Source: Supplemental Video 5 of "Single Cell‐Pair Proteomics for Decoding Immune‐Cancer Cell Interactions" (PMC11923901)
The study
The authors use a capillary probe to place one human natural killer cell (NK92MI line) in contact with one human leukaemia cell (K562 line) in a well of a 384-well plate, film the pair, then recover it for mass-spectrometry proteomics.

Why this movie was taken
It shows example pairs from the live monitoring step. NK92MI cells are stained with a red calcein dye and K562 cells with CellTracker Blue; SYTOX Green in the medium is a nucleic acid dye that marks dead cells. Six separate pairs are shown in two rows of three, grouped under headings printed in the frames. Confocal imaging, 10x objective, 37 °C and 5% CO2. The paper's pair recordings took one image every 5 min for 4 h, starting about 5 min after pairing; no clock is printed, so the exact span of this movie is unsure. Scale bar 100 µm.

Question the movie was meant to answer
How do the two cells of each pair behave over time, does either cell's staining change, and do pairs differ?

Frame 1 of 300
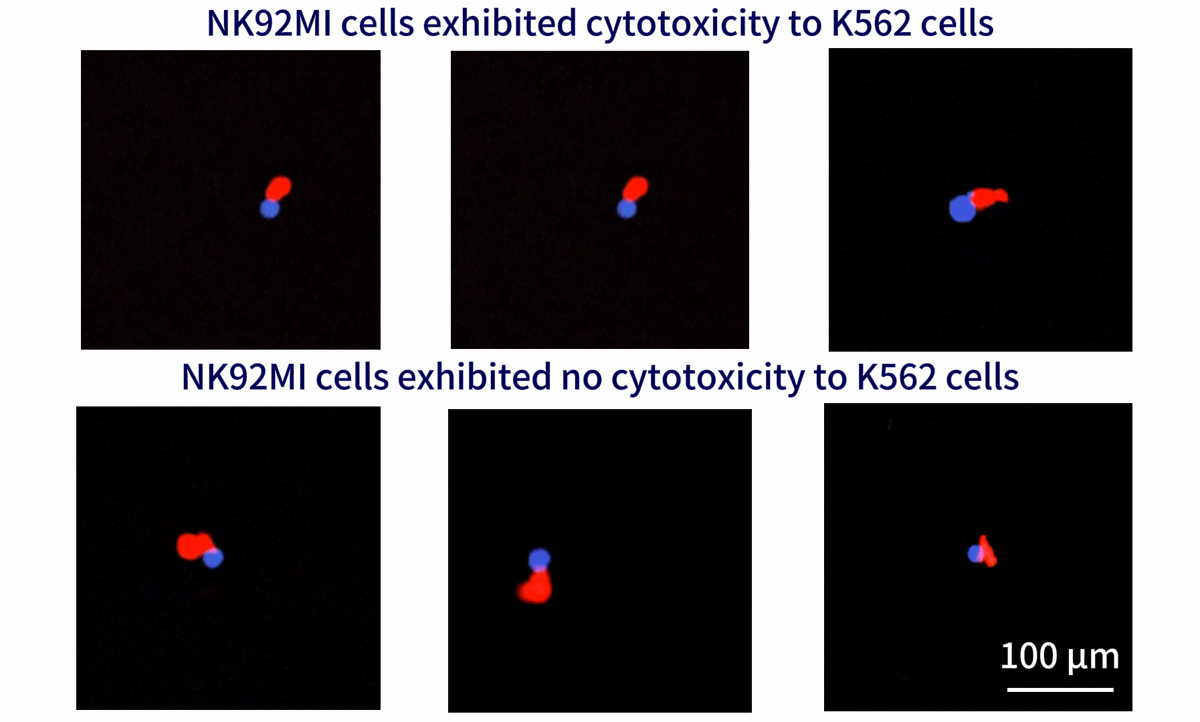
Each well is meant to hold a minimal immune encounter: one NK92MI killer cell against one K562 leukaemia cell, with no neighbours to help or compete. K562 cells carry very little MHC class I, so they give NK cells little inhibitory signal while displaying ligands for activating receptors. In such conjugates, NK cells are known to build an immune synapse, move lytic granules to it and release perforin and granzymes, and the target dies within minutes to hours. Calcein is held by an intact membrane, whereas SYTOX Green reaches nucleic acids only once the membrane fails, so the experiment can ask which contacts end in death and whether the killer survives.

At this point all the pairs are touching and both partners appear intact: the NK cells retain calcein, the K562 cells retain CellTracker, and no SYTOX signal is visible. The K562 cells are round, as suspension cells usually are, while most NK cells are elongated or lobed, suggesting active, polarised cells. The NK bodies in the first two non-cytotoxic pairs have about twice the area of the third's, so an adhering doublet cannot be excluded there. Dye overlap at several contacts fits close apposition, but at 10x it cannot prove a synapse. Nothing yet separates the two groups; the headings give later outcomes. The first two "cytotoxic" pairs are the same image down to the background noise, so they are one pair shown twice and there are only five encounters.

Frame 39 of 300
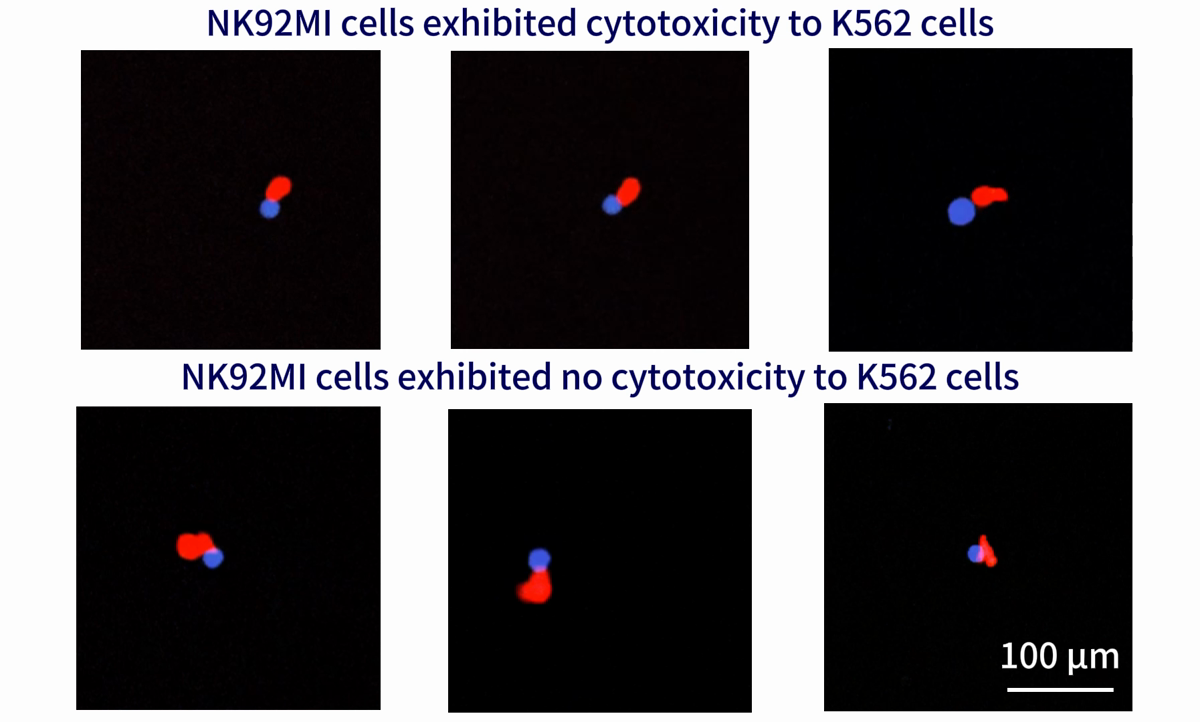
The contacts are being remodelled in two of the pairs labelled cytotoxic, but no target has yet died. In the third, the NK cell keeps broad contact with its unusually large K562 partner (about 26 µm across) at first, then by now has lost the dye overlap, leaving the cells barely touching or just apart. The small CellTracker-positive bump beside the NK cell disappears early and the target rounds up; it may have been a retracted bleb, though 10x cannot resolve this. Loosening could mean detachment after granule delivery or simply a weak, failed adhesion; without SYTOX signal the two cannot be told apart.

In the second pair, the K562 cell shifts about 15 µm while the NK cell moves about 7 µm, yet they stay attached, so adhesion is holding, whether NK motility or passive drift moves them. The first pair still shows the opening image of the same recording, so its stillness is not a biological difference.

The three non-cytotoxic pairs are also still showing their opening images, so they say nothing yet about movement. Wherever a new image has appeared, the cells keep their dyes and their membranes still seem intact.

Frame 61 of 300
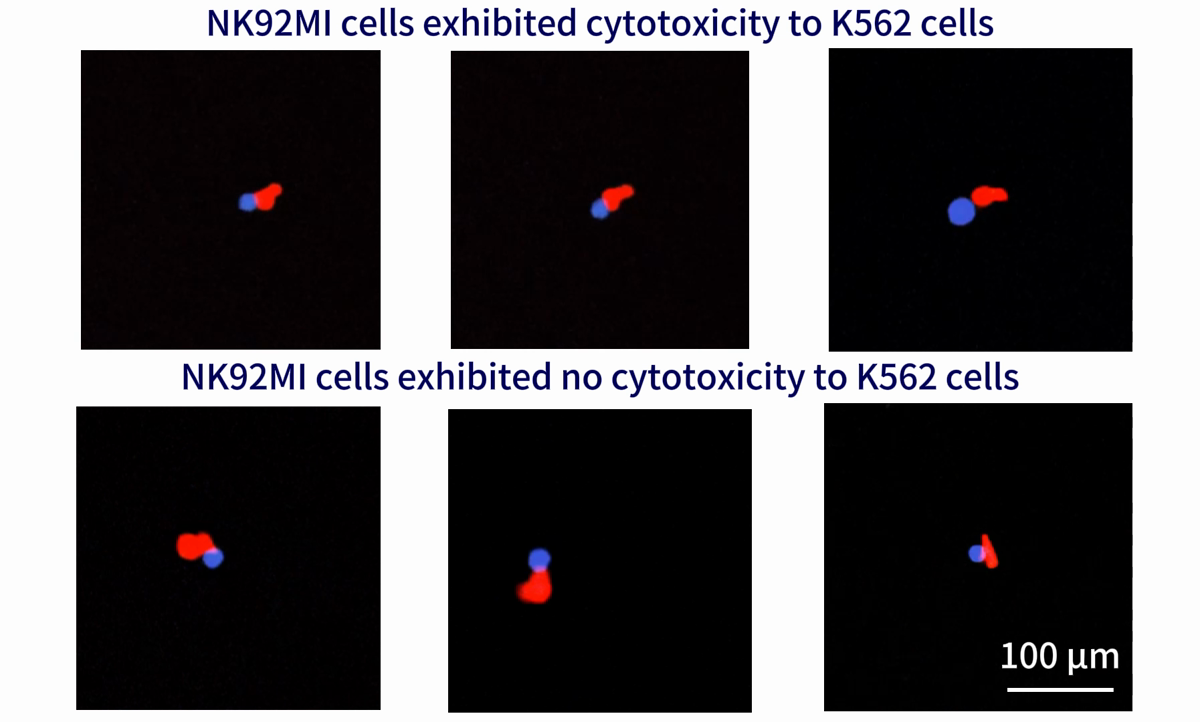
The NK cell in the second cytotoxic pair polarises while holding its target. It goes from a compact oval to a broad body pressed against the K562 cell, with a narrow extension on the far side. The K562 cell then swings around that broad end without losing contact. The extension resembles the trailing uropod of a motile lymphocyte, so the NK cell is probably crawling while pushing or turning its target, although drift could contribute.

The first pair now goes through the same displacement and shape change, in the same order but later. Its images match the second pair's down to the background noise and change at longer intervals, so it is the same recording played about 1.3 times more slowly and adds no independent behaviour.

In the third non-cytotoxic pair, the NK cell straightens into a slim rod but keeps its contact, so shape remodelling alone does not predict killing. The other three pairs show no new image. No SYTOX signal appears, so no membrane failure is detected yet.

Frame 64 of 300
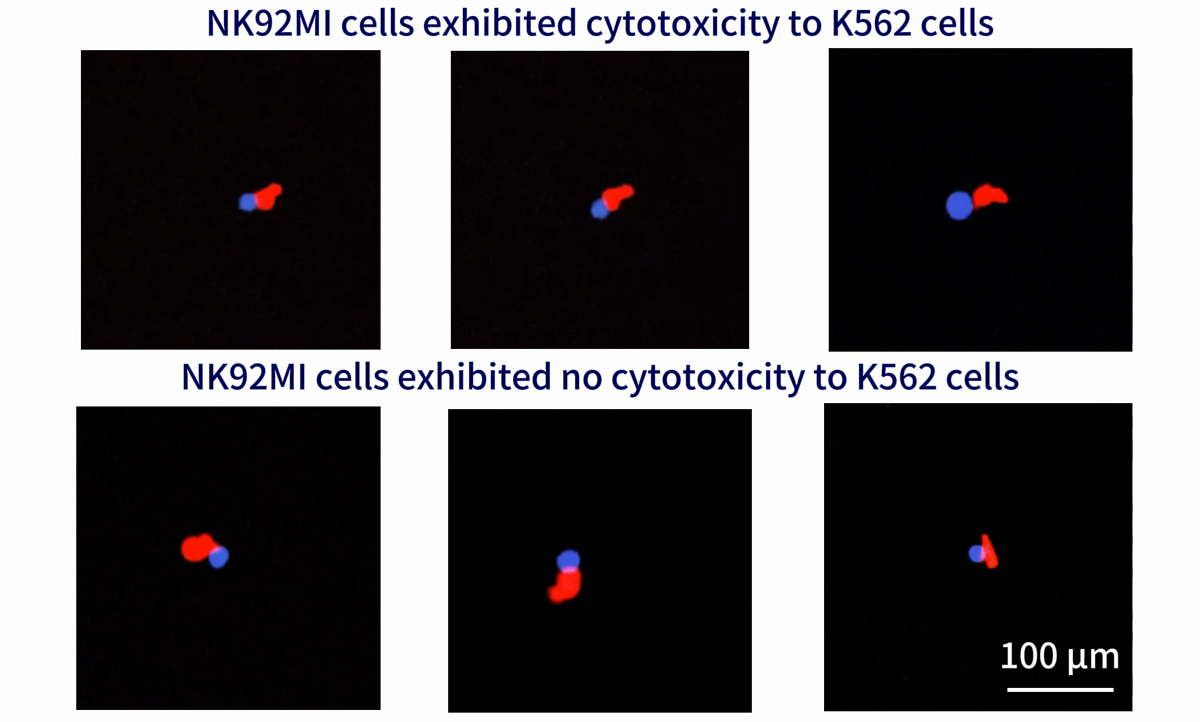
The second non-cytotoxic pair has moved about 28 µm and is still joined, so its contact holds even though the heading says no killing follows. The move need not have been abrupt, because the pair's opening image stayed on display until now. The NK cell also changes from a wedge tapering onto the K562 cell to a curved body with a broader contact and a small lobe at the far end. That reshaping suggests active cytoskeletal remodelling. The travel is less certain: both cells shift by the same distance with almost no rotation, so fluid drift or stage repositioning could explain it as well as NK crawling. The first non-cytotoxic pair moves only a few micrometres and stays joined.

In the third cytotoxic pair, the NK cell bends and its near end lies against the large K562 cell again, while the target shifts slightly. The earlier loosening was therefore probably not final detachment, though a secure synapse cannot be shown.

The other three pairs show no new image. Both dyes are retained and SYTOX remains absent, so adhesion and reshaping still precede any detectable membrane failure.

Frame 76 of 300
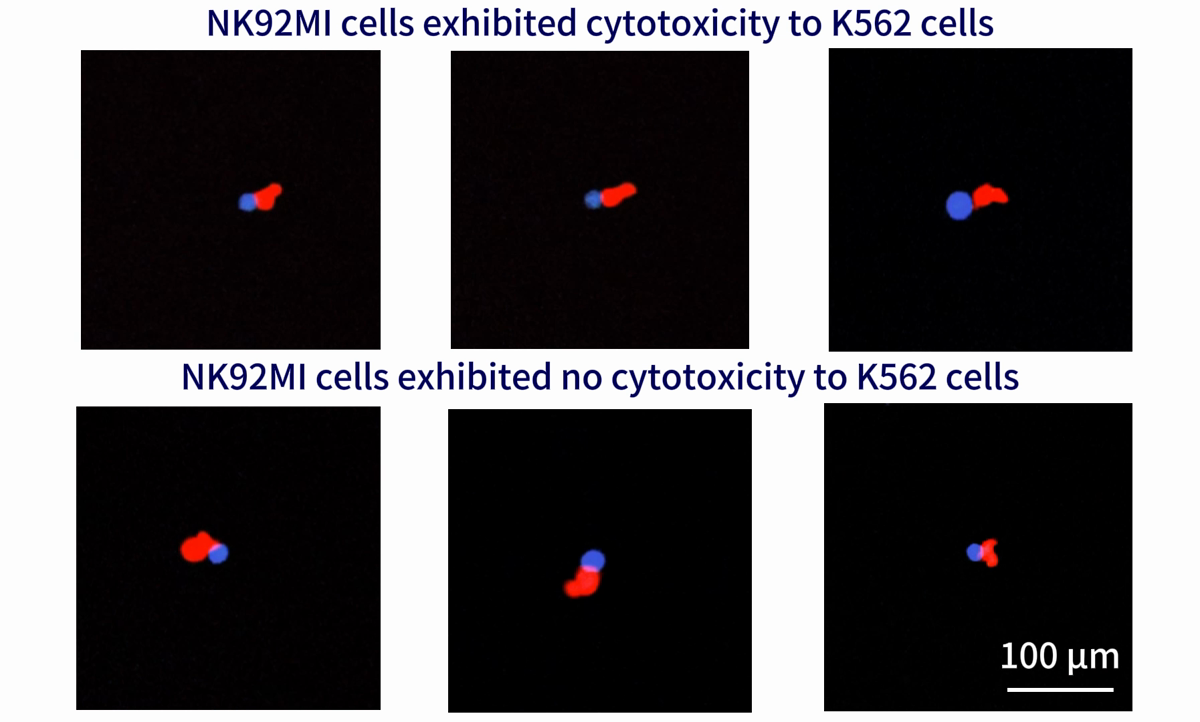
The K562 cell in the second cytotoxic pair may be showing the first sign of injury. It swings about 10 µm around the NK cell's near end until the pair lies almost in line, the NK cell becomes slimmer, and their dye overlap shrinks. The target's CellTracker signal now looks weaker and mottled. Early membrane leakage or the start of SYTOX entry could cause this, but so could a change in focus, and there is no clear SYTOX signal yet. The first pair, the same recording run more slowly, has not reached this step; the third shows no new image.

In the third non-cytotoxic pair, the NK cell contracts from a rod into a short, lobed body curved against its target. It is therefore actively reshaping at the contact, without visible harm to the K562 cell.

The second non-cytotoxic pair travels another 20 µm or so, tilting slightly but staying attached. The target moves somewhat farther than the NK cell, so pure stage repositioning does not fully explain this step, though drift or NK pushing could.

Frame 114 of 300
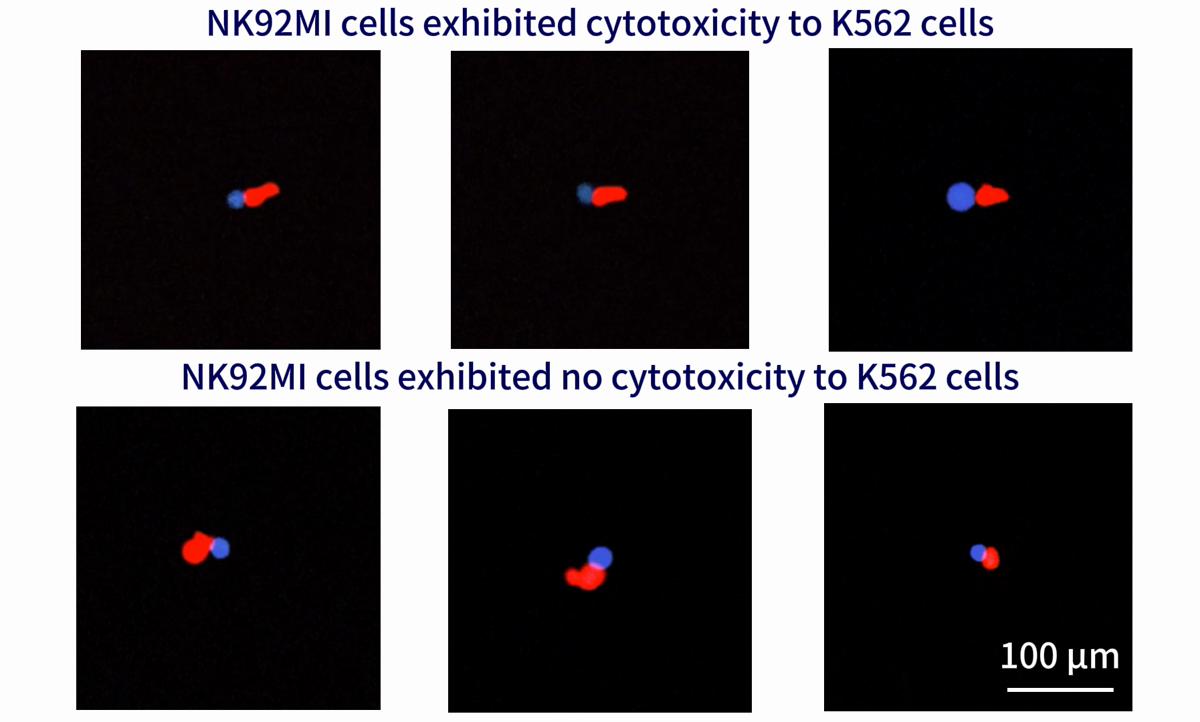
The K562 cell in the second cytotoxic pair is probably losing membrane integrity. Its CellTracker signal fades steadily over this interval and takes on a weak, darker tint that could be the start of SYTOX entry. Gradual leakage after perforin damage would fit, whereas a brief focus change fits less well. The attached NK cell keeps its calcein and changes from a slim rod to a shorter, thicker body still against the target, so the killer appears intact.

The first pair now swings into line and its target becomes dim and mottled, replaying the second's earlier step from the same recording, so it is not independent evidence of injury.

In the third, the large target shifts and the NK cell shortens, touching it only narrowly, with CellTracker undiminished.

All three non-cytotoxic targets stay bright. The third pair's NK cell gathers into a compact oval, and the second's rounds up while keeping a side lobe and its contact. Active reshaping and sustained contact therefore continue without detectable target damage.

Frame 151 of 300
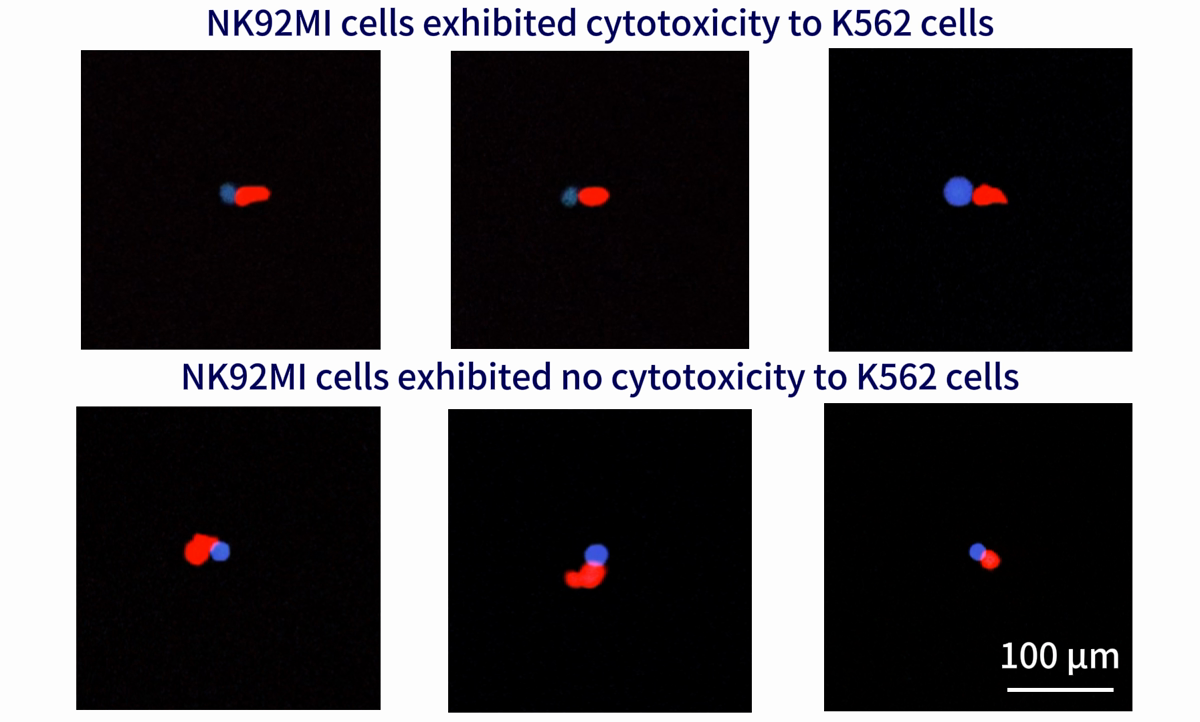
The K562 cell in the second cytotoxic pair is now probably dying. Its CellTracker fades further while a faint, patchy signal consistent with SYTOX becomes a larger share of what remains, as expected if dye leaks out while SYTOX reaches nucleic acids. The target also looks smaller and less regular, which could be shrinkage or only its edge dimming. Its NK cell tilts as the target swings, then shortens into a smooth oval. It keeps its calcein and stays beside the target, so the killer appears intact and has not clearly detached.

The first pair now shows the second's pose and dimming from the previous note, as expected of the same recording run more slowly.

In the third, the large target keeps its CellTracker but may be widening slightly, by about 1 µm. Its NK cell stretches a tapered end away from the narrow contact, so it remains active without detectable killing.

The non-cytotoxic targets also stay bright. The first NK cell broadens near its target, the second shifts slightly with its partner, and the third rounds up, all still attached.

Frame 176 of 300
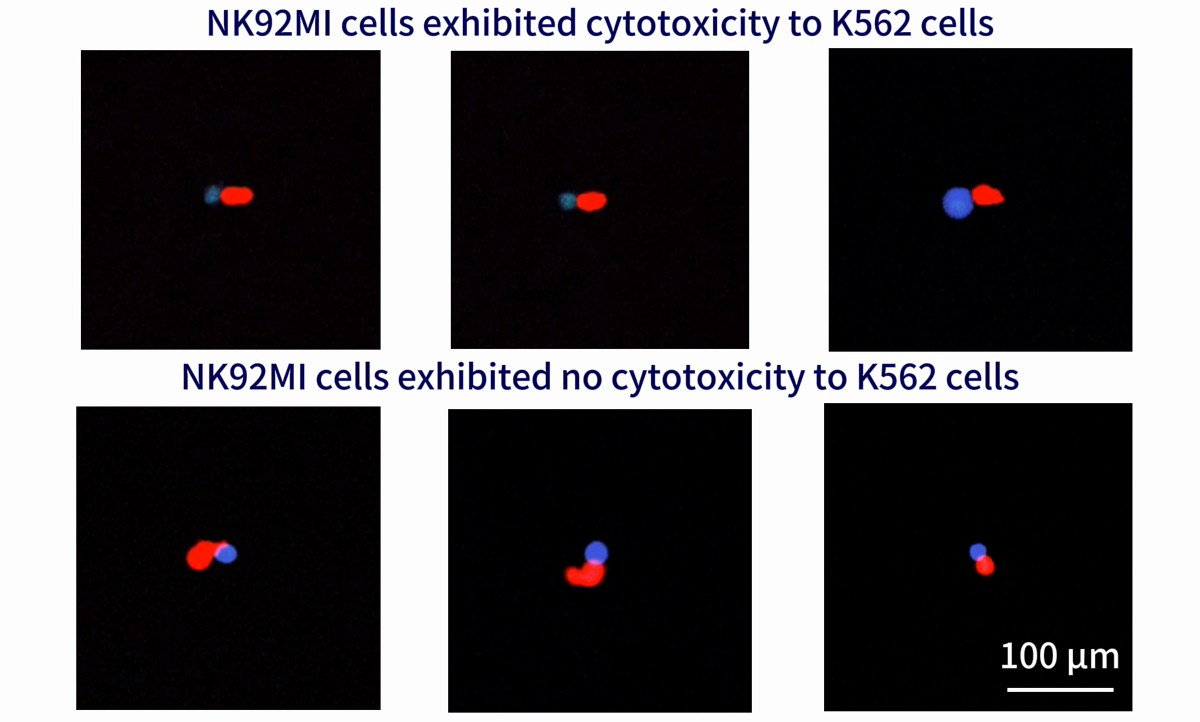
The large K562 target in the third cytotoxic pair is probably being injured, and swelling may be the first sign. About 26 µm across early on, it now measures 28-29 µm, while its CellTracker becomes slightly grainy with a softer edge and it shifts about 10 µm against its NK cell. Water entry through a leaky membrane would swell a cell in this way, but a focus change during the shift could explain part of it; no clear SYTOX signal is present. The NK cell shortens and keeps a tapered far end, so it remains active.

In the second pair, the small target's remaining signal shifts further toward SYTOX, consistent with continuing membrane failure, while its calcein-retaining NK cell stays beside it. The first pair tilts, straightens and fades through the same sequence, as the slower replay.

The non-cytotoxic targets remain bright. The first NK cell draws out a neck toward its displaced target and keeps hold, the third pivots around its target and lengthens slightly, and the second barely changes. Remodelling at these contacts still brings no detectable membrane damage.

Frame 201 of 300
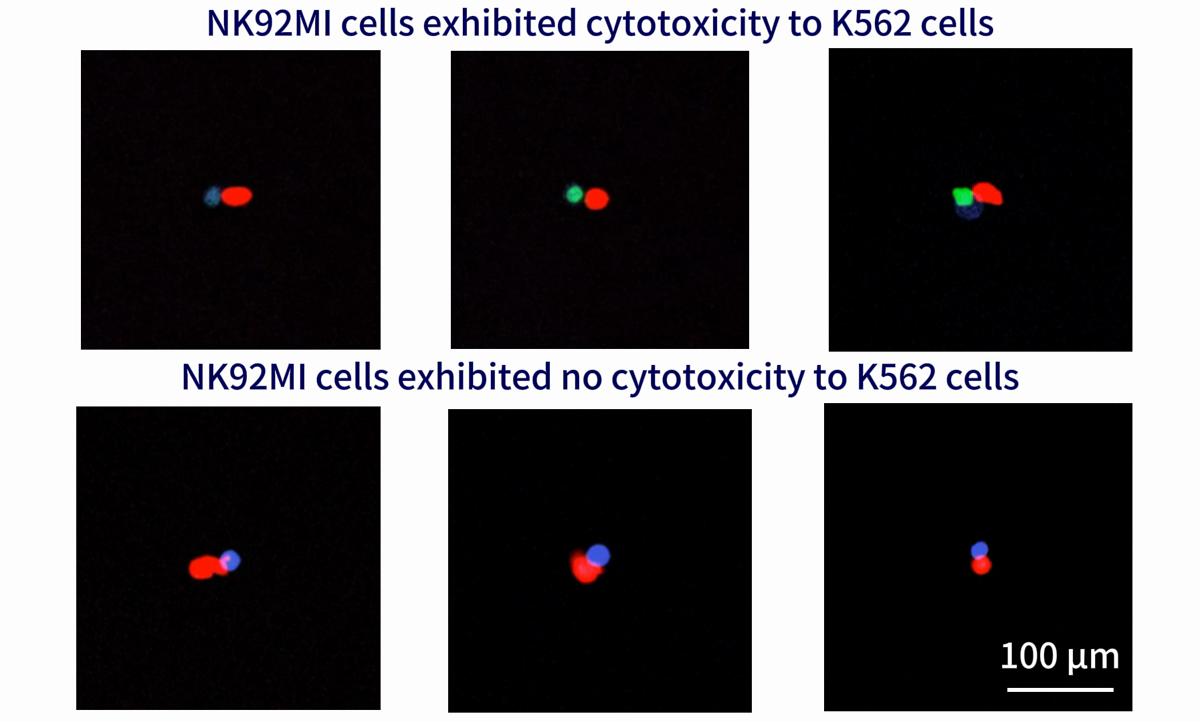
The large K562 target in the third cytotoxic pair dies abruptly: between two successive images its CellTracker collapses to a faint ghost while a bright, compact SYTOX patch appears beside the NK cell. Sudden membrane rupture would release cytosolic dye and expose nucleic acids together. The patch, about 19 µm across, is probably the nucleus, displaced or partly extruded, though 10x cannot tell. This supports reading the earlier widening and graininess as injury. In other NK-target pairs, abrupt dye loss likewise came with rapid swelling and bursting (PMC2980494).

The second pair's target dies more slowly. Its SYTOX signal strengthens stepwise, confirming the suspected membrane failure, while part of its CellTracker stays behind. A narrow gap opens as its NK cell rounds up. That fits release of a dead target, but drift could also part them. Both killers keep calcein. The first pair's NK cell becomes a smooth oval, again replaying the second's earlier sequence.

The non-cytotoxic targets retain CellTracker without SYTOX. Their NK cells still remodel: the first overlaps its target more, the second gathers into a compact body and the third pivots and rounds.

